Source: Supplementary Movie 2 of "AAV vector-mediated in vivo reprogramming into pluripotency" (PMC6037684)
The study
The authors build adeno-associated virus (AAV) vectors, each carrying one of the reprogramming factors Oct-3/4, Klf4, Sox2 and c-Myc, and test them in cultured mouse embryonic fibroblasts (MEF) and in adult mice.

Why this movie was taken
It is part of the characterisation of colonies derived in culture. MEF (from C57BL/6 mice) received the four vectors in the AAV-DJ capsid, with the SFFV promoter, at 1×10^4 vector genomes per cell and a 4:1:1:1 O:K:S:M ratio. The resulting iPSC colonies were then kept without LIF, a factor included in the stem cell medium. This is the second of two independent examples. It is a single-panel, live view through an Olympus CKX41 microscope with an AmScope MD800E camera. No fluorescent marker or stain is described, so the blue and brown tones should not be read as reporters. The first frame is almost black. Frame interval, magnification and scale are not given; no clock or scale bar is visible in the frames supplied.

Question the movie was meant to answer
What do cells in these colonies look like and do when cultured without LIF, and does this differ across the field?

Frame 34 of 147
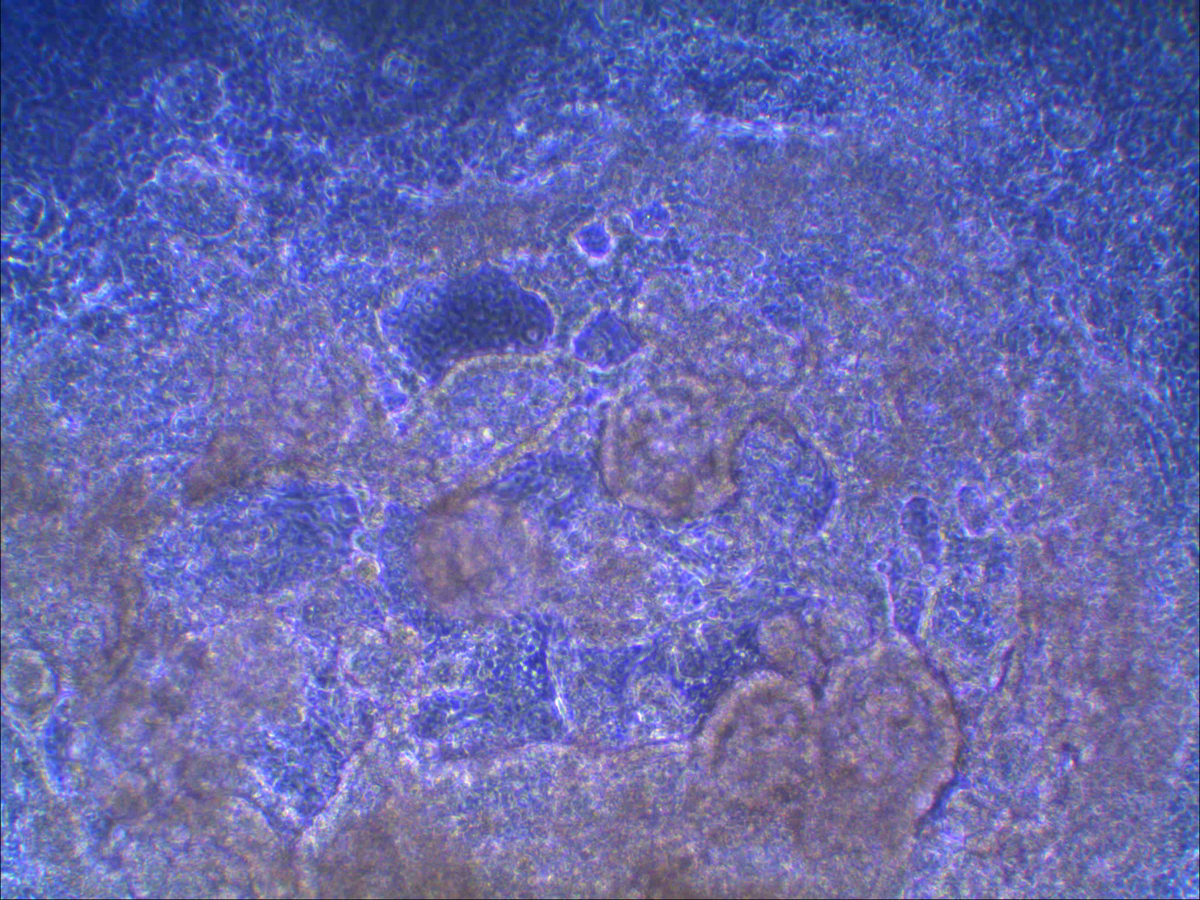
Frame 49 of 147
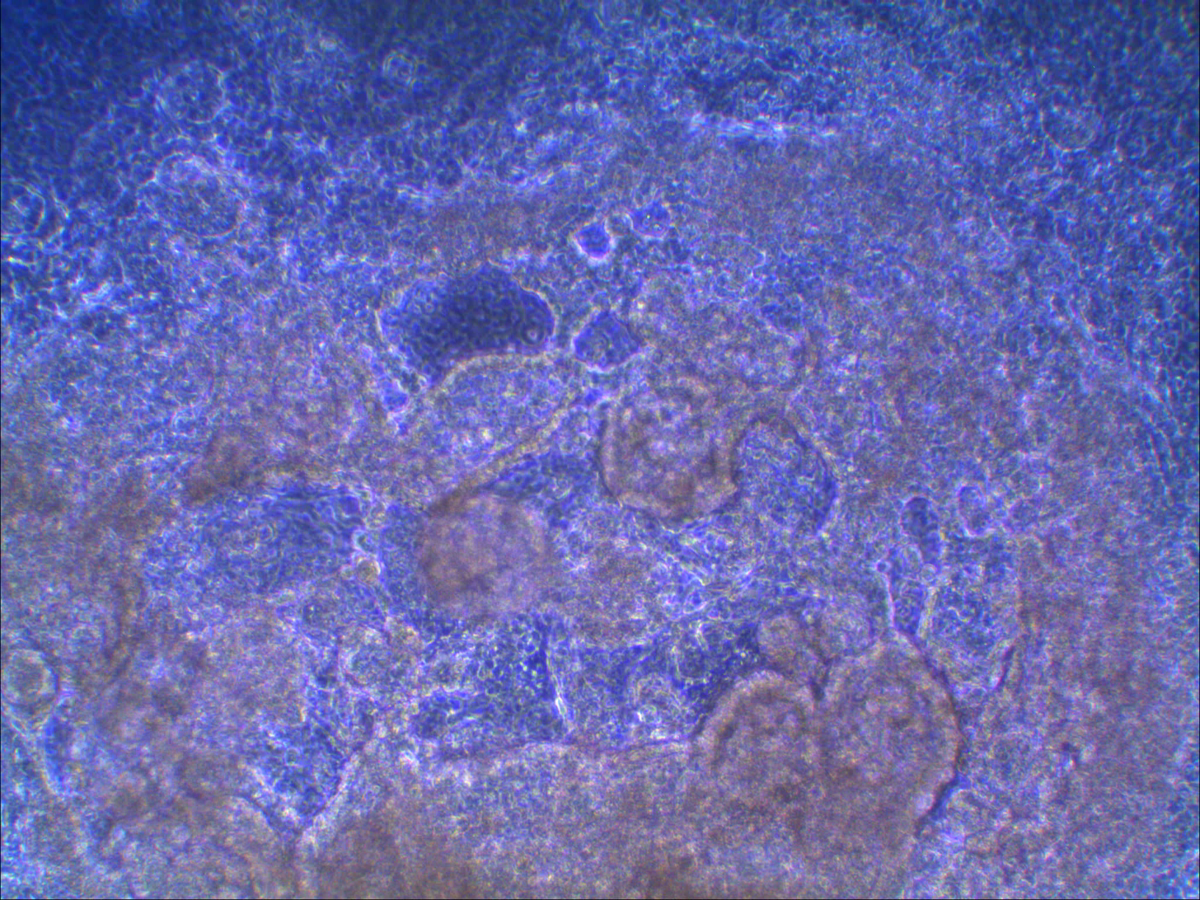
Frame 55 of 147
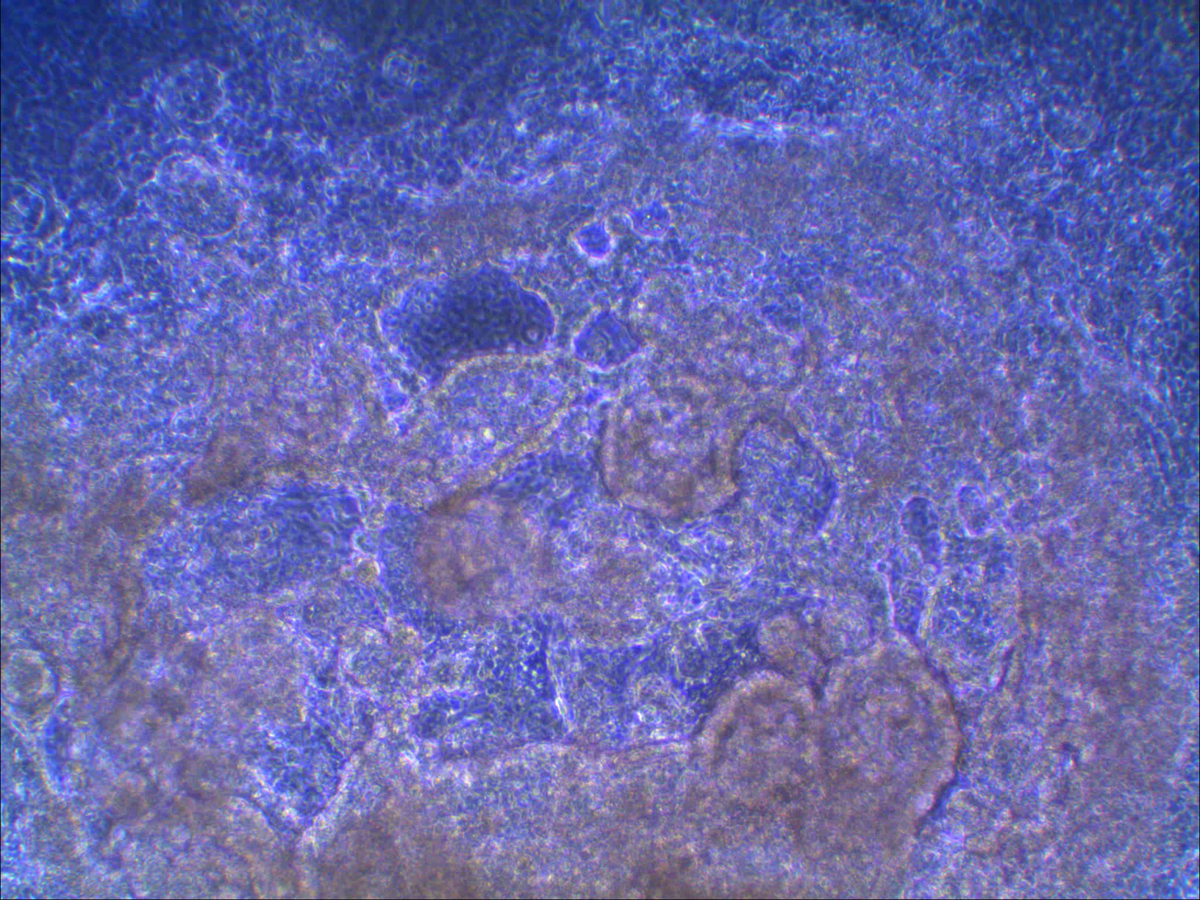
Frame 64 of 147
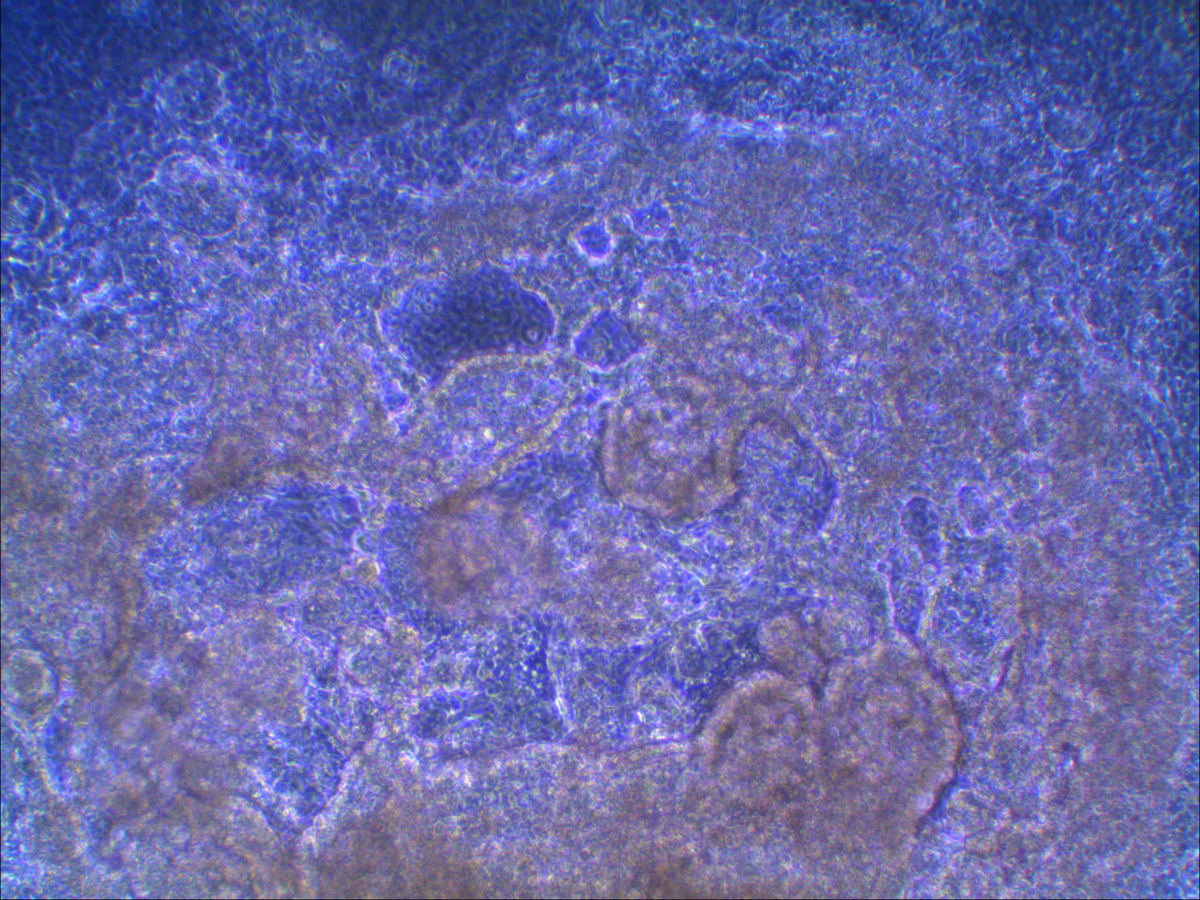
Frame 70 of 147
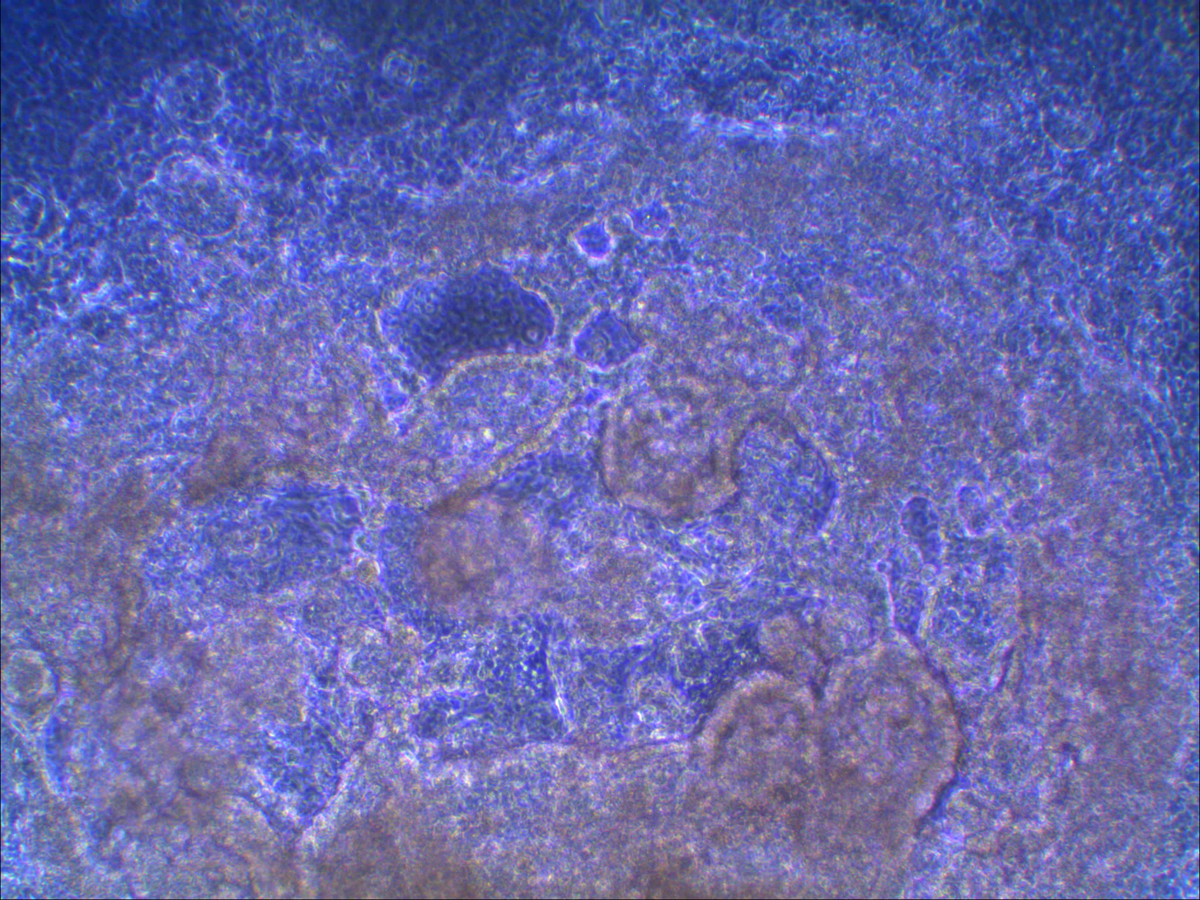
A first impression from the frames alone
The mass and the sheet slow down together while neighbouring foci keep their rate. Noted whole-mass beats (17, 26, 38, 49, 57-58, 69, 84, 97, 110, 120, 136) have a mean gap of about 10.4 frames over the first five gaps and 13.4 over the last five. The sheet changes at about the same time: its gaps are mostly 10-12 frames up to about frame 61 and mostly 12-15 from then to 142. Over the same span the core stays near 7.6 frames, the tissue beside the clear space near 6.4 and the nodule near 11. Cooling on the stage or a change in frame rate should slow all foci, so the slowing looks local. The inference is that mass body and sheet share a pacemaker, a conduction path or a metabolic or mechanical state that excludes the core inside the same mass. This is stronger evidence for a link than their order alone. Timings are good to about one frame and there are few beats.

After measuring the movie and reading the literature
Two irregular beating patches, no proven shared slowing
In one short clip of stem-cell-derived beating tissue, two of eight tracked patches have longer average gaps between beats later on while the steady ones keep time, but both are irregular throughout, one ends with an early beat, and the clip is too short to tell a real slowing from ordinary beat-to-beat variation.

The test that would settle a shared pacemaker, calcium imaging or a cut at the mass-sheet border in a longer record, cannot be run on this file. The tests that could be run do not support it.

I tracked eight patches that contract at different rates and obtained beat trains on every frame, checked for mass and sheet by displacement. Four are regular: tissue beside the clear space (every 6.4 frames), core (7.6), far right (9.0) and nodule (11.3), with 3-6% variation. The mass body and the sheet average near 12 frames and vary by more than 20%.

The first reader's counts are accurate. Mass gaps average 10.4 frames over the first five and 13.4 over the last five. Sheet gaps, up to frame 142, go from 10.8 to 13.3 either side of frame 64. The regular foci do not shift, and a 24% step injected into each was detected in four of four, so cooling or a frame-rate change is excluded.

The shared slowing itself is not established. None of eight foci has a significant change point. The sheet contracts again at frame 147, five frames after the reader's last beat: displacement is 1.49 pixels against 0.11 at rest, and the frame resembles earlier sheet beats. With it, the sheet's change has p=0.48; without it, p=0.004 at the reader's split but 0.058 once the split is scanned. The mass gives 0.05-0.06, or 0.33 one gap later. This negative is weak: the test finds a 29% step in only 34-50% of trains this irregular. Ordinary variability suffices, but a real step is not excluded.

Mass and sheet gaps covary (r=0.73, p=0.014) and the beats alternate for 11 of 11 cycles. Yet across all 28 pairs the covariation has family-wise p=0.18, the distant lower-left B patch is nearly as correlated with the mass, alternation occurs in 17% of surrogates, and the lag drifts from 1.6 to about 6 frames. Apparent 2:1 timing with the 6.4-frame focus is not significant when scanned.

Movie 1 has one common rhythm without slowing and cannot test the claim. The paper reports only that beating cells appeared; Figs 1 and 4 and Supplementary Figs 4 and 5 show no beat data. The nearest known work, cardiomyocytes joined through fibroblasts that gain and lose synchrony (PMC3123623), and beat-rate variability in cultures (PMC9541716) make this an ordinary case.

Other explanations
1. Shared pacemaker, conduction path or metabolic state that slowed both (the reader's reading), about 10%. For: covarying gaps, r=0.73; low power means a real step could be missed. Against: early sheet beat at 147 with no mass beat between; drifting lag; split-dependent p; pair not significant after correction.

2. Late 2:1 locking of sheet and mass to the 6.4-frame clear-space tissue, about 10%. For: late sheet gaps 12.4-13.2 and two mass gaps of 12.8 are close to twice 6.4; 5 of the 5 sheet beats from 91 to 142 fall at phase 0.83-0.96; 4 of the last 5 mass beats at 0.92-0.97; the beat at 120 looks premature with a full pause (9.9+15.8=25.7). Against: scanned p=0.11 (sheet) and 0.24 (mass); early sheet gaps already include 12.1-12.4; beat 147 is off phase (0.65); lower-left A scored p=0.013 on the same test, uncorrected.

3. Cooling or frame-rate change, under 3%. Against: core, nodule, clear-space and far-right foci did not slow, and a 24% step in them would have been seen.

4. Codec or exposure artefact, under 3%. Background jumps every 5 frames and brightness steps by 2 grey levels at multiples of 5. This may blur timing by about a frame but would not lengthen gaps in two foci only.

5. Frames lost just before 147, about 10%. The other foci are at rest there as expected without a loss, but this cannot be excluded. Without that beat the sheet change-point p is 0.058.

Items 4 and 5 concern measurement and can coexist with the others.

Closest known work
NEAREST: PMC3123623 (passages read). Cardiomyocytes joined through fibroblasts synchronize, lose and regain synchrony, and do not always lower interval fluctuation. Same: loosely related beating patches. Differs: defined on-chip networks with electrical recording.

PMC9541716 (passages read): power-law beat-rate variability in cardiomyocyte cultures; cites the same in embryoid bodies, and synchronization without contact. Same: rate wandering as normal behaviour. Differs: monolayers on electrodes.

PMC8178324 (passages read): joined clusters synchronize to an interval longer than either original. Differs: clusters put in contact and truly synchronized.

PMC4710702 (passages read): regional loss of calcium synchronization in human iPS-cardiomyocyte clusters. Differs: calcium, human cells.

PMC12900431 (passages read): ratio locking and parasystole in iPSC-cardiomyocyte spheroids, the framework of rival 2. Differs: optogenetic pacing.

LEFT AS NEW: only a description of eight separately timed foci in one mouse iPSC outgrowth, with two irregular ones whose covariation does not survive correction. The search was limited to open-access titles and abstracts.

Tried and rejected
- Whole-mass PCA mixes core and body beats; replaced by joint template regression.
- Nine-component ICA isolated the mass body but mixed other foci.
- Frame-147 duplication: tested, rejected.
- Codec five-frame jumps: present, judged too small to make the effect.
- Late 2:1 locking to the clear-space focus: p=0.11 sheet, 0.24 mass; lower-left A p=0.013, uncorrected.
- Mass-sheet alternation as evidence of coupling: p=0.17.
- Mass-sheet covariation corrected for 28 pairs: p=0.18.
- Power and injected-step controls: strong for regular foci, weak (34-50%) for irregular ones, so the negative for mass and sheet is inconclusive.
- One long nodule gap (91.3 to 104.1) coinciding with sheet beats: one event, not pursued.

